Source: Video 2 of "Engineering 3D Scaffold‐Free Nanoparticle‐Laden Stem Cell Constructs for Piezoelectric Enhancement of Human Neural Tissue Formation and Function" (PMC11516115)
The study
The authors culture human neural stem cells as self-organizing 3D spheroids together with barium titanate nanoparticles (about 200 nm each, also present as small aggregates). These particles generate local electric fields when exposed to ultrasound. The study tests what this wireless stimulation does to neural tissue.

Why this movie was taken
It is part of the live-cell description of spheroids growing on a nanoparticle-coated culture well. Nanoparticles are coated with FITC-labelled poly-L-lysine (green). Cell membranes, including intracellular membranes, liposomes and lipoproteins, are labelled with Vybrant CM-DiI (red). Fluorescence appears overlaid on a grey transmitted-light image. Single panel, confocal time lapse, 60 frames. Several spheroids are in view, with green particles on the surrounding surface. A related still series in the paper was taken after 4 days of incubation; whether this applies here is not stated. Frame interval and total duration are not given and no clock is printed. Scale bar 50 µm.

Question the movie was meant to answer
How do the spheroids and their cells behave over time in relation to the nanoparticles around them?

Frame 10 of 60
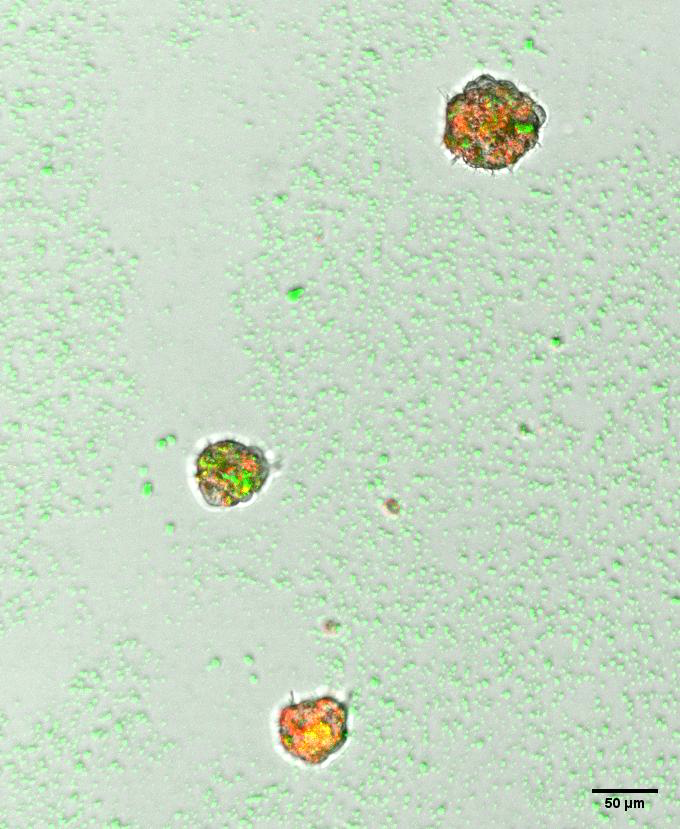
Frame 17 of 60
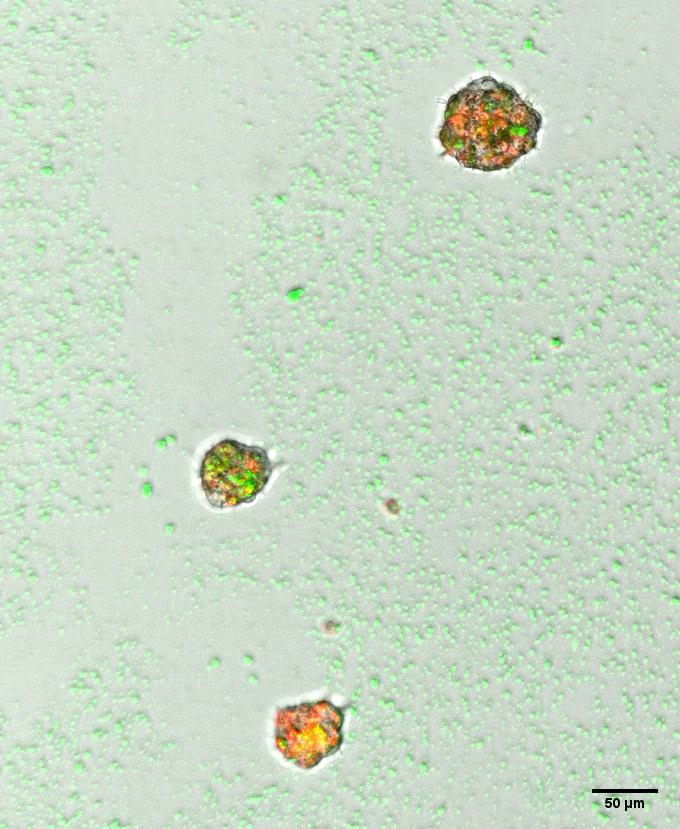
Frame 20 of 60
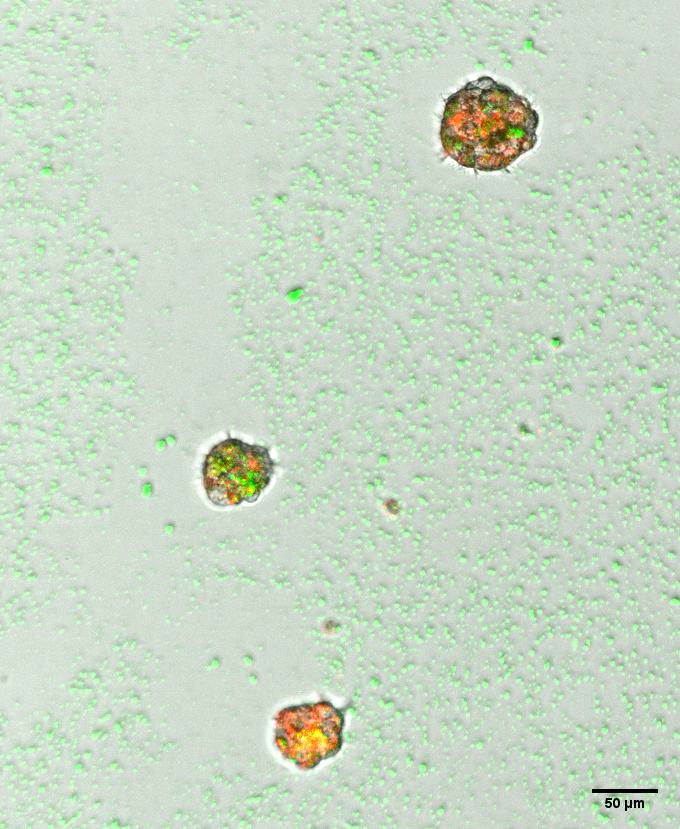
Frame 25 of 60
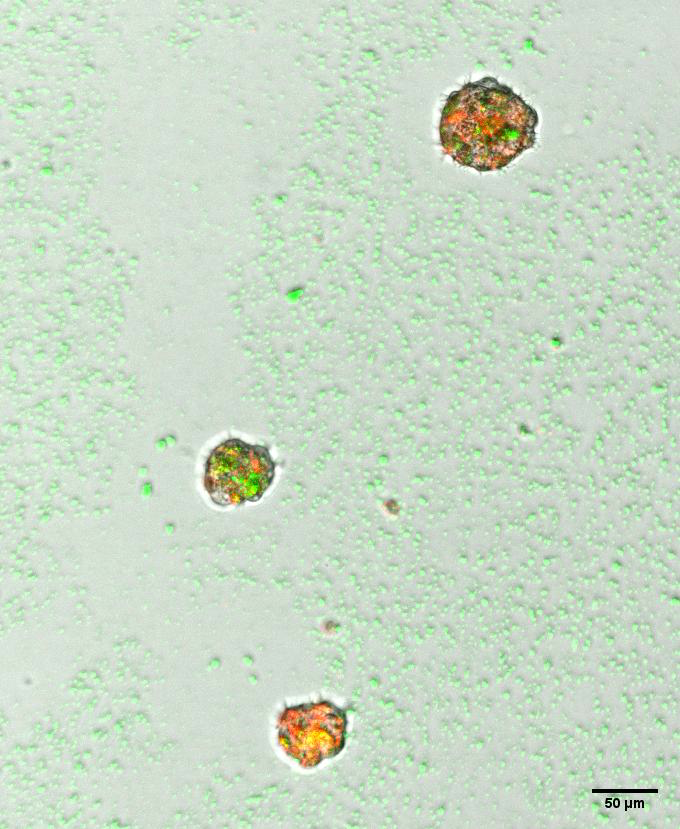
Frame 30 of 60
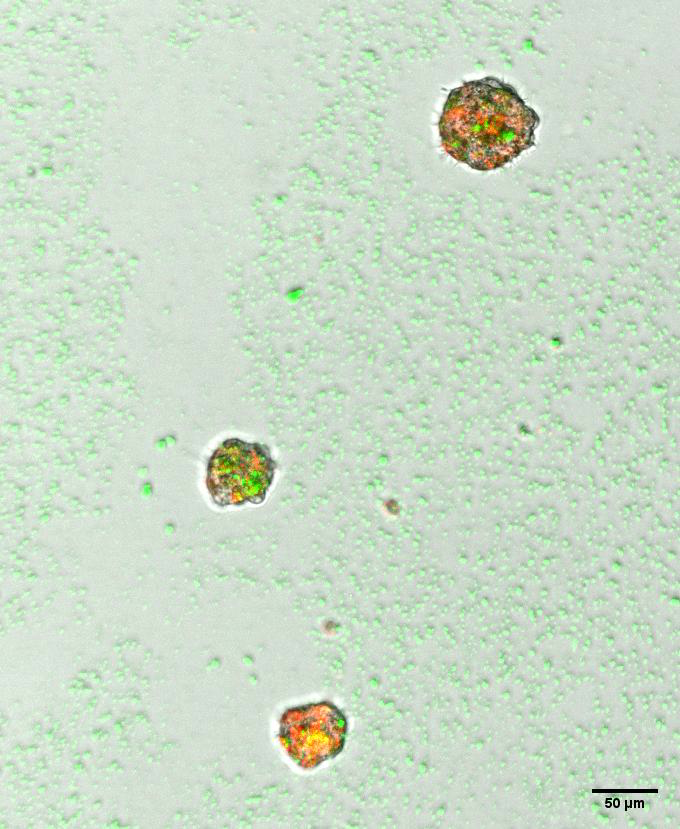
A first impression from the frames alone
Delayed, abrupt capture of one aggregate along a retracting process. Seen: the process touches an aggregate about 5 µm across by frame 17. The aggregate stays put until about frame 23, slips slightly, then travels about 11 µm between frames 25 and 30 while the body moves about 1 µm. Known: polycations bind cell membranes, and retracting actin processes can exert pulling force. Inference: tension builds until the aggregate's bond to the substrate fails, a stick-slip haul rather than the spheroid rolling over its cargo. This would make a neural stem cell process a particle-harvesting tool and offers a natural readout of pulling force against particle adhesion.

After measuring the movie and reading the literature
Neural spheroid reels in one particle clump
In one event, a thin dark strand joins a neural stem cell cluster to a clump of nanoparticles on the dish and, after a long pause, the clump moves quickly onto the cluster; the authors already show this event and attribute such captures to retracting filopodia.

The observation is real, and it is one event. A fluorescent clump about 5 µm across lies just off the upper right corner of the bottom spheroid. After drift correction it stays within about 1 µm of its place through frame 23, is 1.6 µm away at frame 25, and crosses to the spheroid edge in about three frames, 12.2 µm from its origin by frame 30. The spheroid centroid moves about 0.9 µm over frames 25-30, and the corner tissue at most 0.54 µm per frame during the run, against 4.6 for the clump. Of 482 clumps on the substrate only this one disappears. A dark strand joins body and clump in all 25 frames before the run, is missing in all 14 control directions, and vanishes when the clump leaves.

Several measurements narrow the claim. The connection is detectable from frame 1, so its start and the length of the delay are unknown. The slip at frame 24 is within tracking noise. The spheroid is not quite the smallest in view.

The interpretation is two claims. That a cell process attached to this clump and brought it in is well supported, though actin and contraction are untested. That tension builds until the substrate bond breaks, a stick-slip haul, is not established. The gap between body and clump was widest at frame 19, 8.5 µm, and had shortened to 5.8 µm by frame 25. The body was approaching, so any rising load had to come from the process itself; a contraction that merely starts late would look the same. A membrane lobe may also take part: a dark wedge widens before capture, but similar widths occurred earlier without capture.

The authors have this event. Figure 2E follows the same clump at the same corner with arrowheads for filopodium movement and particle displacement, and Video S3 is a crop around it, not a replicate. The text reports uptake about 180 s after first contact and names sweeping and filopodia retraction as the main routes. I found no position-time trace or force argument.

Elsewhere, macrophages held surface-bound bacteria by filopodia but needed a lamellipodium to lift them, which cautions against pure pulling. HeLa cells tear anchored nanoparticles from a substrate with estimated forces, so the proposed readout has a precedent.

Verdict: confirmed, and already in the source paper. What remains is the pause-then-run timing of one event. Deciding between pull and shovel needs 3D membrane and actin imaging, graded adhesion, and actin or myosin inhibition.

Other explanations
1. Late contraction against a weak bond, no tension build-up: about 50%; fits the shrinking gap at least as well as stick-slip.
2. Membrane sheet or lobe lifts or covers the aggregate (hook-and-shovel), about 30% as a contributor, can overlap with 1. For: dark wedge at the corner widens from about 4.5 to 7.2 µm over frames 22-26. Against: width was already 5.7-6.8 µm at frames 8-13 with no capture, so it may just follow gap length. Not excluded in 2D.
3. Body rolls over or sweeps in the aggregate, under 5% for frames 25-28. For: the body did approach by about 2-3 µm over frames 19-25 and one point on the right flank moved 1.0 µm at 24-25. Against: corner flow is at most 0.54 µm/frame in frames 25-28 against 4.6 for the aggregate. Motion after frame 32 (another 10 µm) may be surface flow or rotation; unresolved.
4. Free drift or medium flow, about 3%: 481 other aggregates not lost, and a strand is present.
5. Drift, splice, compression or tracking error, under 2%: two encodings agree.

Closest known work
Nearest: PMC11516115 (source, opened): same event, mechanism and a delay of about 180 s. Left as new: only the frame-by-frame pause-then-run track of one event.
PMC3791455 (opened): macrophage filopodia hold surface-bound E. coli; filopodia alone did not displace bacteria and a lamellipodium had to push underneath. Same: long hold on a surface-bound target before lift-off. Differs: cell, target, specific adhesin, no inward haul by the filopodium. It cites earlier work on filopodia as tentacles pulling targets.
PMC6940367 (opened): HeLa cells tear anchored nanoparticles off a substrate at about 28-37 pN, also without specific ligands; actin/myosin inhibition lowers uptake frequency. Same: cell force against a particle-substrate bond, the proposed readout. Differs: ventral side, 100 nm particles, no long process.
PMC6689027 (abstract only): myosin IIA-dependent filopodia adhesion under pulling force.
The filopodia-as-tentacles paper was not accessible.

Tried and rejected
Drift and splice: not the cause. Rolling or sweeping by optical flow: too slow. Tension by edge-to-site gap: went against build-up by body retreat; mask failed partly at frame 15 (area drop), other frames stable. Process width as a test for a lobe: inconclusive. Strand continuity against 14 control directions: strand confirmed, but onset of contact cannot be dated. Other removals: none, with the known removal recovered. S3 as a repeat: rejected, same recording. Searches for neural stem cell filopodial capture and cleared particle substrates gave no closer case.

